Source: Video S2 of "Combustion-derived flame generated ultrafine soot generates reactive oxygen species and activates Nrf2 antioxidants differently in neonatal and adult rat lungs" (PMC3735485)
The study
The authors use laboratory-made premixed flame particles (PFP), an ultrafine soot rich in polycyclic aromatic hydrocarbons that stands in for vehicle exhaust, and study oxidative stress and antioxidant responses in cells and in rat lungs.

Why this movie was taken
It is the PFP-treated sample of an ex vivo test; a separate video shows the vehicle (PBS) control. The right cranial lobe of an eight-week-old male Sprague Dawley rat was inflated with agarose and bisected to expose the main axial airway. PFP (10 µg in PBS) was pipetted onto the airway lumen in a proximal to distal direction. CellROX Deep Red, a cell-permeable probe that fluoresces when oxidised by reactive oxygen species, was added; after 1 hour of treatment the lung was washed and imaged continuously on a zoom confocal microscope. Red is presumably CellROX; the paper does not say what the green channel is. Single panel, no structures labelled; 33 frames, printed clock 00:00:00 to 05:15:45 (about 10 min apart). Scale bar 100 µm.

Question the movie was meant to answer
Does the CellROX signal in the treated lung change over time, and if so where and how?

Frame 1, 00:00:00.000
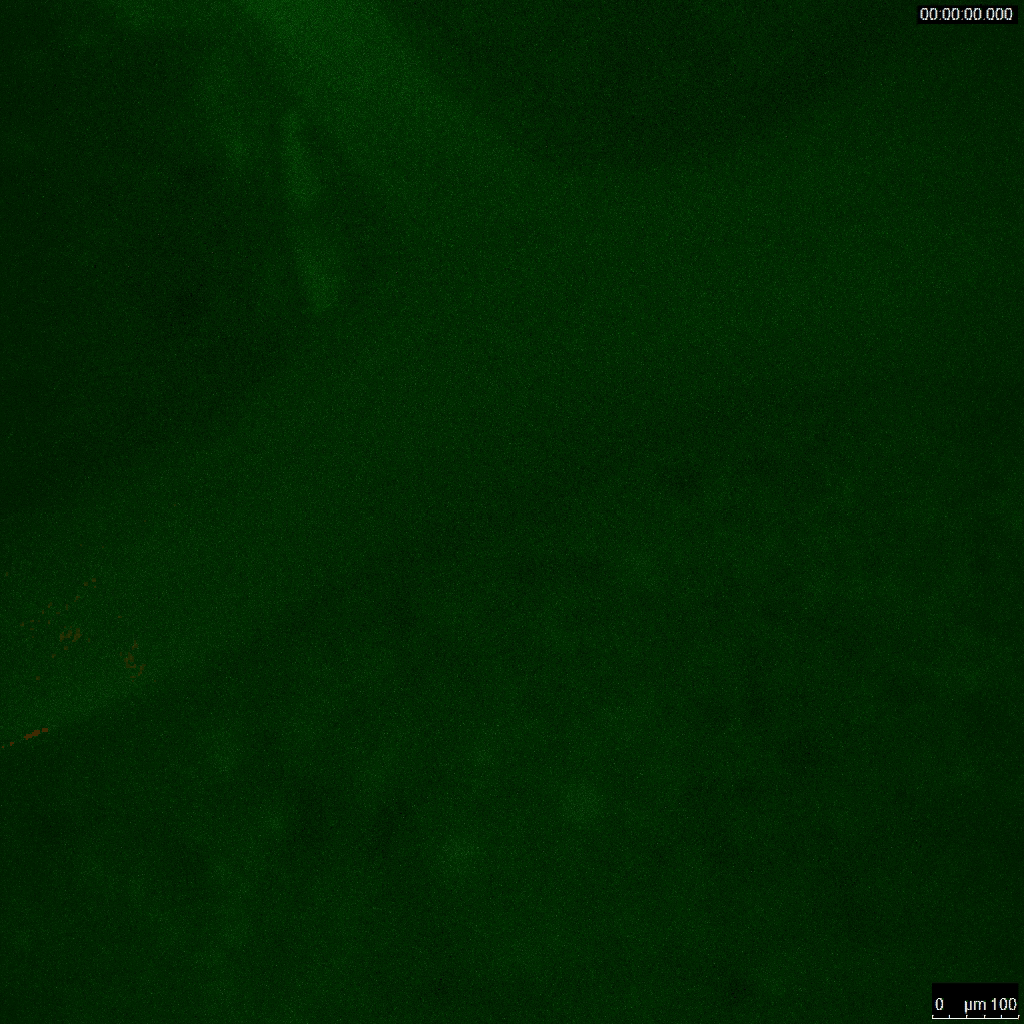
This is living rat lung, a bisected lobe with the main axial airway opened so that its lining faces the microscope. In rat conducting airways, ciliated and secretory cells, including club cells, form that lining. Club cells are rich in cytochrome P450s that bioactivate some aromatic pollutants (for 1-nitronaphthalene in rats, PMC1570074), and could similarly convert soot PAHs into reactive intermediates and redox-cycling quinones; glutathione and antioxidant enzymes normally hold the resulting oxidants in check. The experiment asks where that balance tips after PFP lands on the epithelium, with oxidised CellROX as the readout.

A smooth diagonal band is probably the airway, apparently with a branch joining it, and the mottled tissue alongside is probably alveolar parenchyma. The faint second channel that outlines them is unspecified, perhaps autofluorescence of elastin and collagen.

Clock zero already follows an hour of exposure, yet detectable probe oxidation is confined to one end of the airway: about two dozen specks, typically about 4 µm across and so probably parts of cells, and a short, stronger line along its margin, where the wall may be seen edge-on. The rest of the airway and the parenchyma show almost none. These first foci could mark uneven particle deposition, more susceptible cells, or damage from cutting; uneven probe access or focus could also contribute, and this frame cannot separate them.

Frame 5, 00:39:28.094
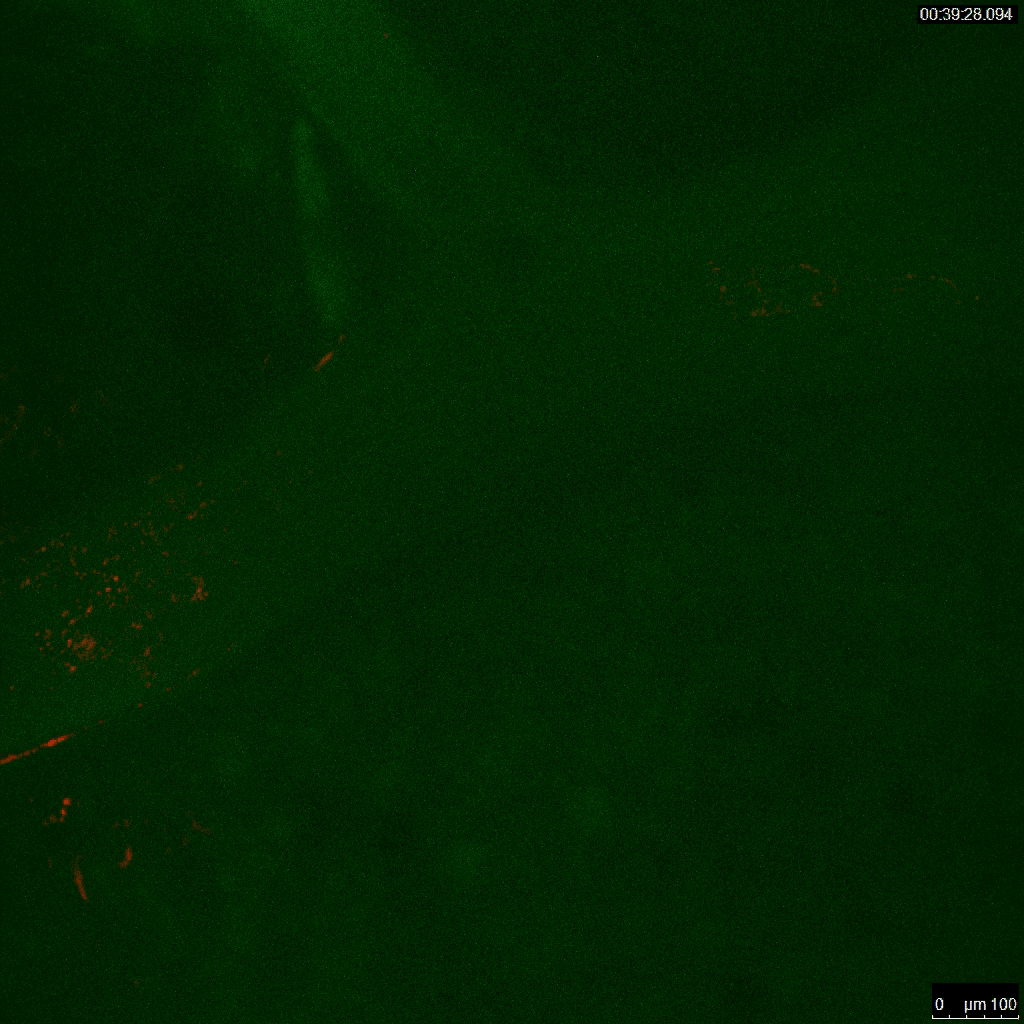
More cells are now oxidising CellROX faster than their antioxidants can prevent it. The first focus brightens and recruits new specks, mostly smaller than a cell, step by step over about 40 minutes, spreading across the airway lining and a short way along it. The streak on the airway margin also strengthens. Because oxidised probe accumulates, this shows continuing oxidation, not necessarily a rising rate.

No single front explains the response. By about 10 minutes, separate foci appear in the parenchyma on both sides, with a faint one at the branch junction, and between 20 and 30 minutes a distant stretch of airway lights up while most of the lining between stays dark. That favours local differences in PFP dose, probe access or cell metabolism over one signal passed from cell to cell, although the first patch itself does spread outward. The parenchymal foci, some elongated, could be macrophages, vessel cells or cut-injured cells.

The distant specks trace a partial oval, possibly where the curved lining crosses the focal plane, so slight focal drift could also reveal some foci. Over the same interval the PBS control also gains signal along airway margins, in parenchyma and faintly in lining, so this early rise cannot simply be credited to PFP.

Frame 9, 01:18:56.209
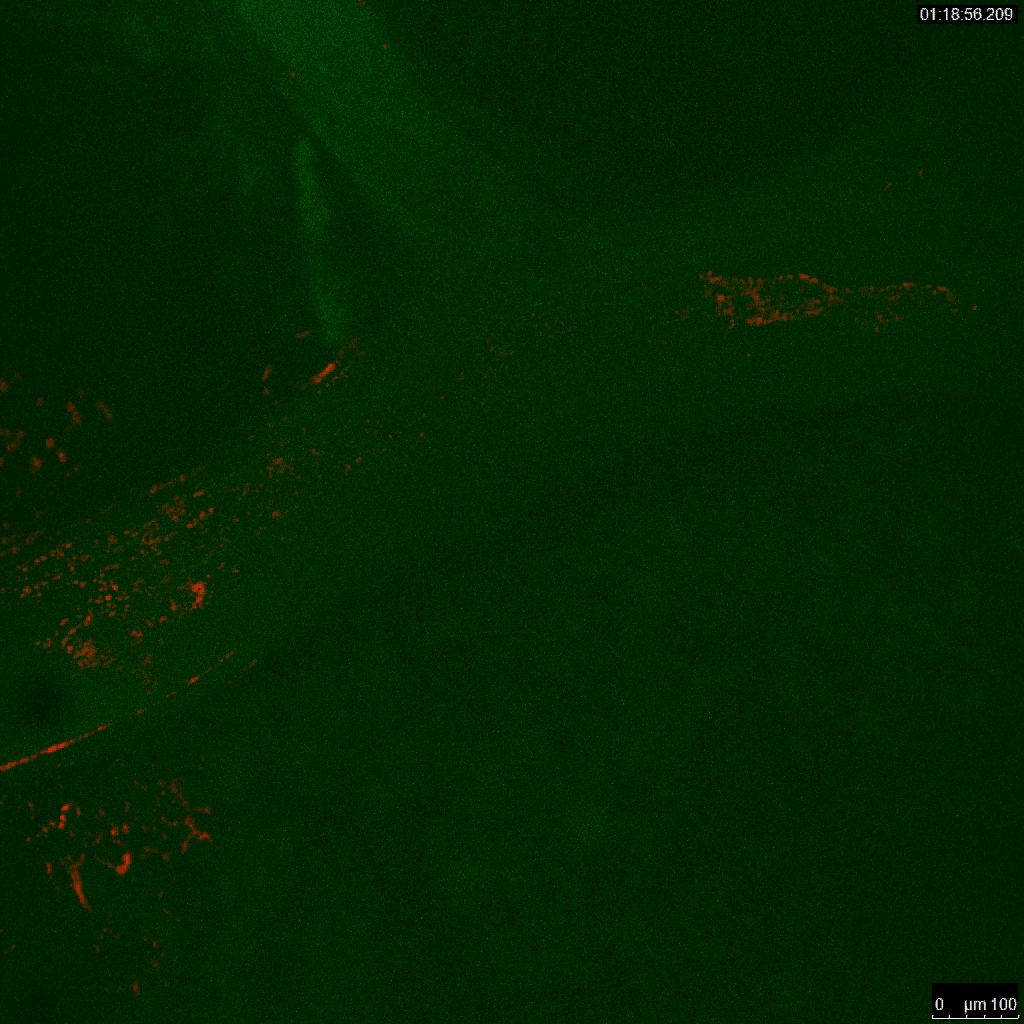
Oxidation is deepening in cells already positive and reaching lining that was quiet. Established foci brighten in place, so the same cells, or compartments within them, probably keep accumulating oxidised probe. Around the first patch, new specks extend along the airway past the branch junction, mostly after about an hour, thinning with distance. The distant patch fills from a broken outline into a mesh, and sparse specks now appear between the two. Separate foci and local spread therefore coexist: cells could be exhausting glutathione at different times according to PFP dose and metabolism, although local oxidant spread is also possible.

Beside both airway margins, parenchymal foci multiply. Some form elongated or branching shapes that stay put, which fits septal or vascular cells better than crawling macrophages. Most parenchyma remains dark, arguing against uniform probe autoxidation. The tissue shifts slightly, so focus may reveal some specks, but gradual brightening across separate regions supports real accumulation.

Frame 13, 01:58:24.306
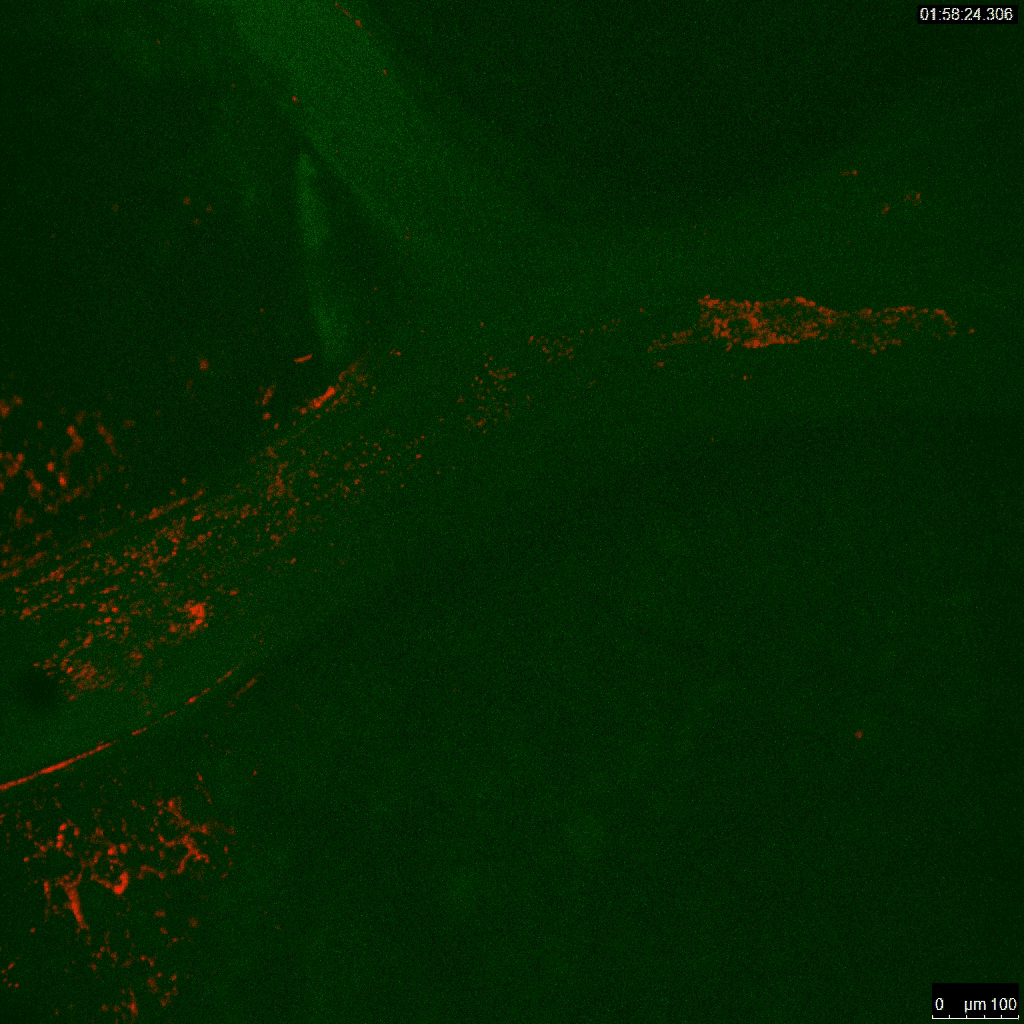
Airway cells between the two original patches are now tipping into net oxidation. The few specks there gather into small clusters over these 40 minutes, nearly linking the patches into an interrupted strip along the airway. These clusters arise in place with dark gaps, so no continuous front joins the patches. The first patch, however, does recruit outward: its core gains about a third, while lining a few hundred micrometres further along the airway gains two- to threefold. Such graded delay could reflect particle or probe dose falling with distance, or an oxidant or injury signal moving between cells; specks that stay fixed while new ones appear beyond them do not separate these. Lining between this patch and its nearer margin stays mostly dark.

A strip along the airway's length could follow where the PFP suspension ran and settled. The tissue also slides roughly 25 µm and the airway outline sharpens gradually, so a curved wall coming into focus may contribute.

Older positive cells keep accumulating oxidised probe: the distant mesh fills in and doubles its signal, and the first patch gains about 60%, much as in the previous interval. Beside the airway, parenchymal foci join into a branching network, strengthening the septal or capillary reading; suspension spilling onto the cut surface might explain their exposure. Isolated foci also appear along the branch and far out in parenchyma, which otherwise remains dark.

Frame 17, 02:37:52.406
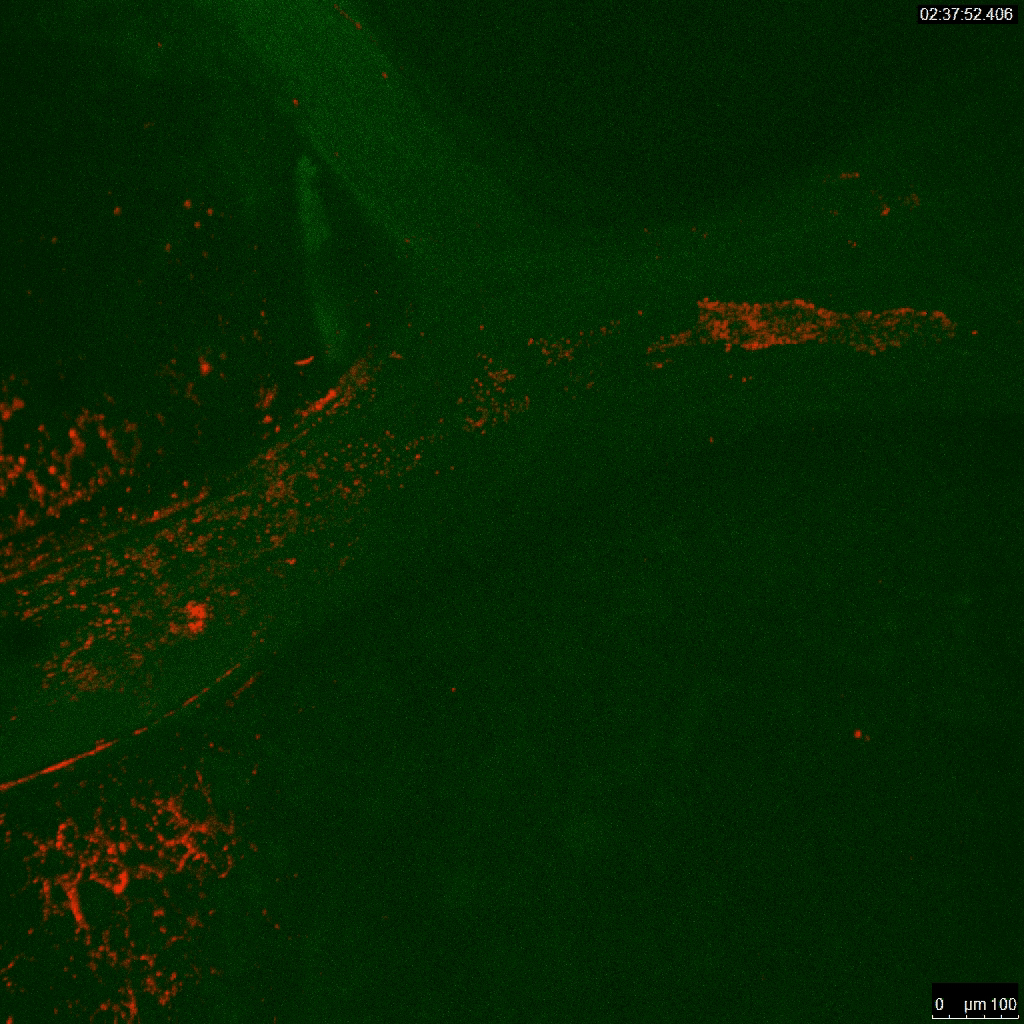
Oxidised probe is now building up in both tissues, fastest in the parenchyma. Over these 40 minutes septal signal on one side of the airway nearly doubles and on the other more than doubles, filling in gradually. Some foci join into arcs around dark spaces about 40 to 60 µm wide, plausible for septa around alveoli, so the probe probably sits in epithelial or capillary cells of those walls. Fainter, separate foci also strengthen near the branch, and a few appear in distant, otherwise dark parenchyma.

The airway has not stopped. The central clusters double, the distant mesh gains about 40%, the first patch about a third, and positive lining extends further along from the first patch. The compact focus there brightens and widens. Lining between this patch and its nearer margin stays dark, which still favours local differences in dose, access or susceptibility. The outward extension leaves room for a spreading influence as well.

The parenchyma's faster rise need not be a PFP effect: the PBS control lung also accumulates signal in parenchyma beside its airways at comparable clock times. Cutting injury, hours ex vivo or slow probe penetration could account for part of it.

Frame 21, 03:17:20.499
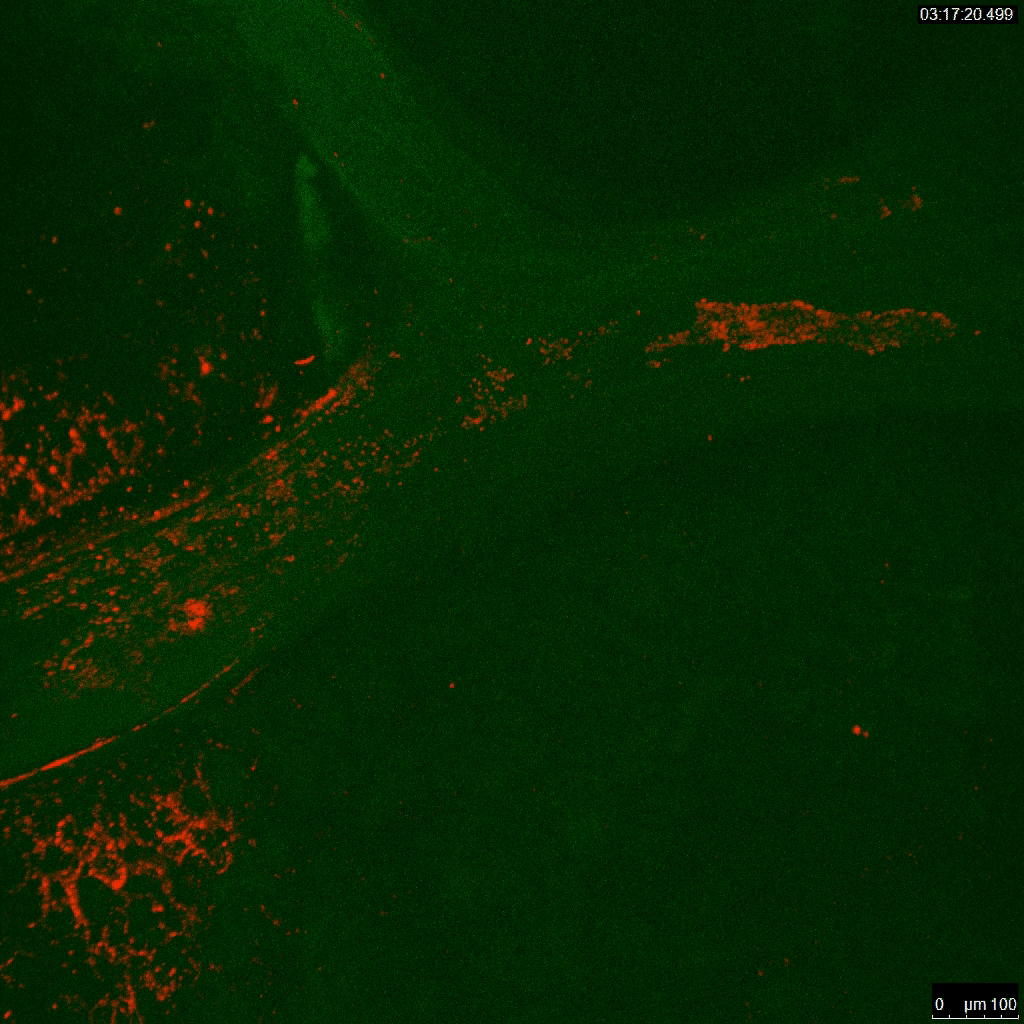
Airway and parenchyma both keep accumulating oxidised probe, but the airway is slowing more. The distant mesh slows most, gaining about 15% over these 40 minutes after about 40% in the previous interval. The first patch still gains about 20% and the central clusters about a third, and lining beyond the first patch continues to fill. The compact focus becomes broader and more granular, its bright area growing about 40%, perhaps as adjoining cells or compartments turn positive.

In the parenchyma flanking the first patch, the septal network thickens and fills in on both sides, by roughly a third on one and two thirds on the other. Isolated foci near the branch also strengthen, and faint specks now dot distant parenchyma. The sites are thus at different stages: the distant mesh is nearing its limit while later-starting cells catch up.

Continuing gain elsewhere makes general probe exhaustion or bleaching a poor explanation for the mesh's slowing. Almost none of its signal reaches the top of the display range, so saturation is not the reason either. Local probe depletion, restored antioxidant defence or reduced oxidant production remain possible, and the accumulated signal cannot choose between them.

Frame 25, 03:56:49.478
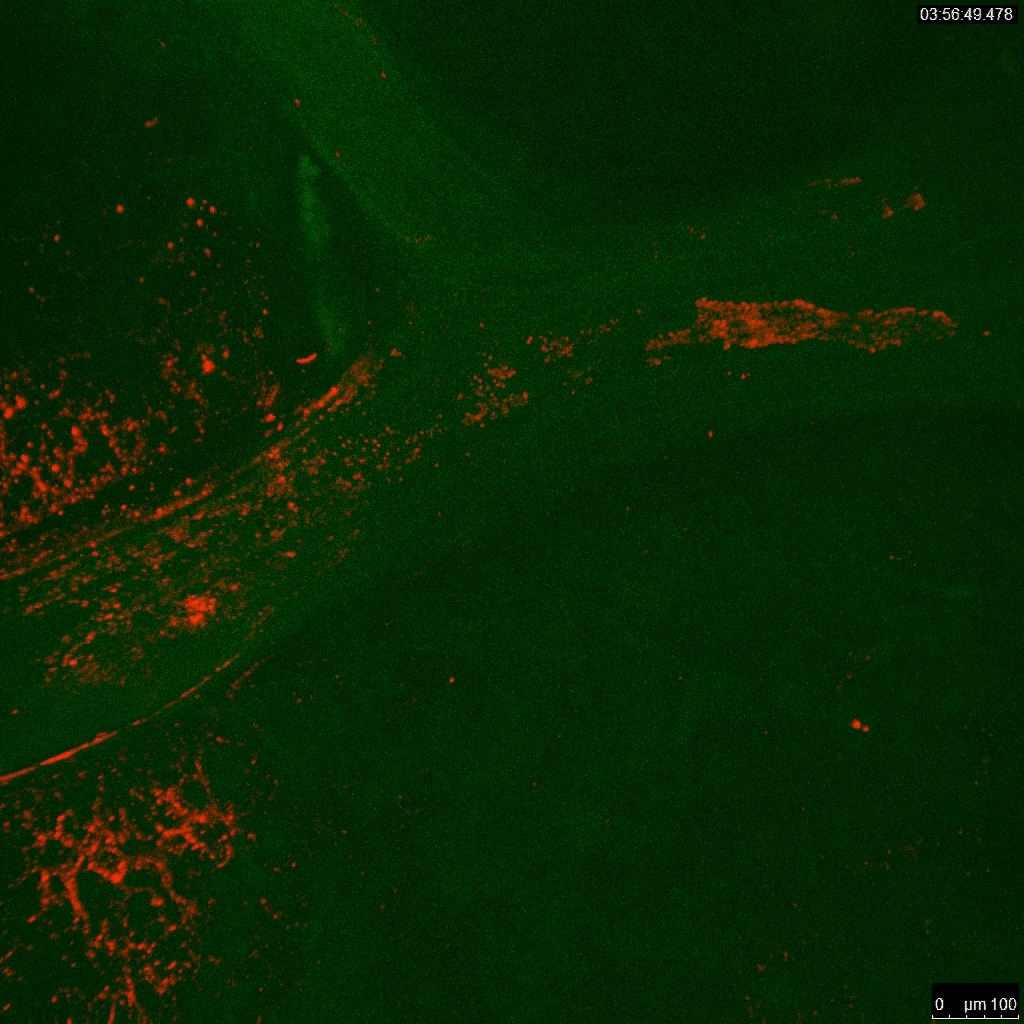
Net oxidation continues at a reduced pace in most places, so the lung is slowing rather than at a plateau. The distant mesh gains only about 10% over these 40 minutes, but the first patch still gains about 15%, the flanking septa roughly 20 to 25%, and the central clusters about a quarter. The compact focus keeps enlarging. Dark lining between the first patch and its nearer margin persists, which fits lasting local differences in dose, probe access or antioxidant capacity.

The clearest new activity is in distant parenchyma, where sparse, faint specks roughly triple in number, and among foci near the branch. These may be septal cells losing redox control late, through slow exposure or the stress of hours ex vivo; slow background probe oxidation could also contribute. The parenchyma shifts a few micrometres relative to the mesh, so some specks may simply have come into focus.

The PBS control likewise recruits scattered parenchymal foci over hours, progressively deeper from its airway. This late, diffuse component therefore needs no particles, although a PFP contribution is not excluded.

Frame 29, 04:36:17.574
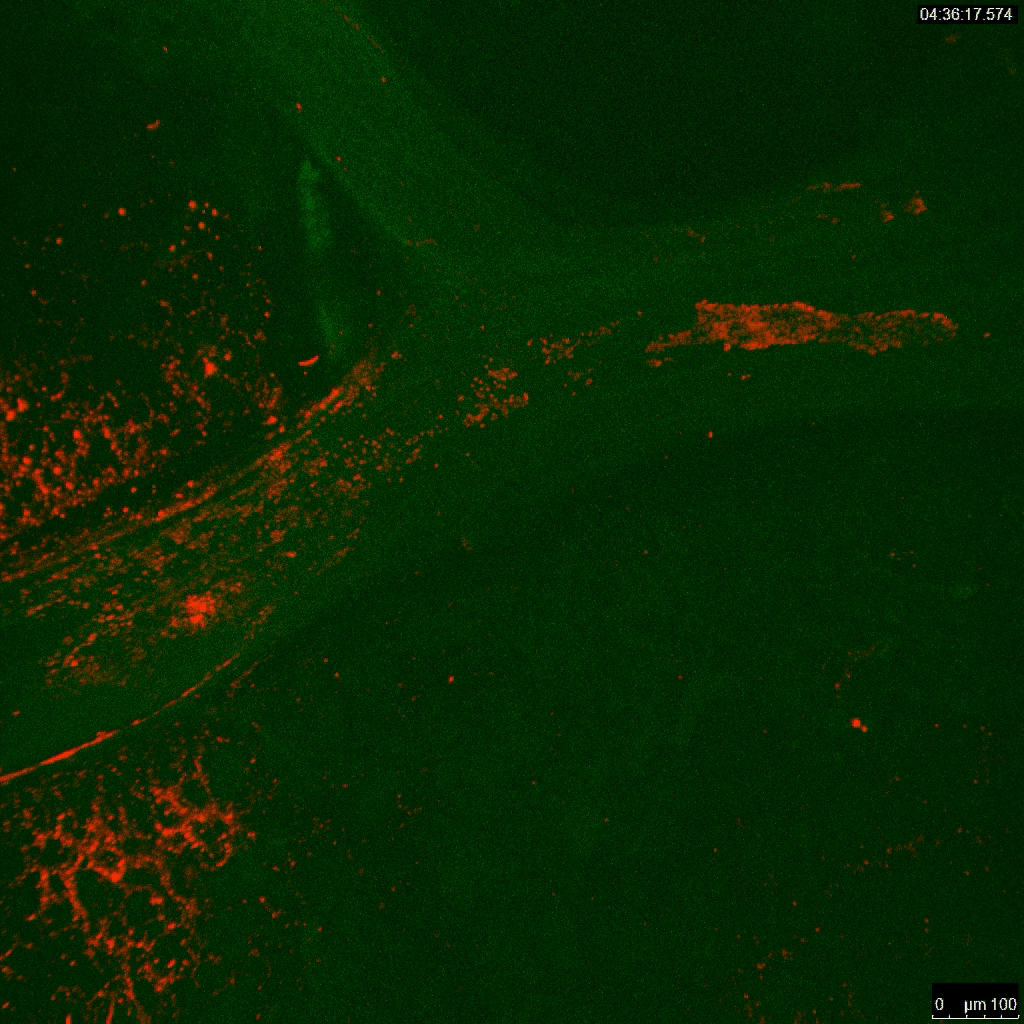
The oxidation pattern is established but still building. The distant mesh is nearly level, gaining about 6% over these 40 minutes, and the central clusters and first patch gain about 10%. The compact focus still enlarges: its bright area grows by about a fifth, to roughly 2,000 µm², as granules fill in around it. Cells in and around this site thus continue to tip into net oxidation or add probe. The dark lining between the first patch and its nearer margin stays dark, so these cells are probably still coping or received little PFP or probe.

No established patch fades, so there is no sign of widespread probe loss through cell rupture, although probe bound to dead cells could persist too. In the PBS control, by contrast, the faint lining signal declines during its later hours. Persistence here may therefore reflect stronger or continuing oxidation, but the control was imaged more often and its focus may have moved.

Recruitment also continues in the parenchyma. The flanking septa gain about 10 to 15%, foci near the branch become more numerous, and scattered faint specks far from the airway increase by about two thirds without forming a visible front. This fits late, independent loss of redox control in single cells, or slow background oxidation.

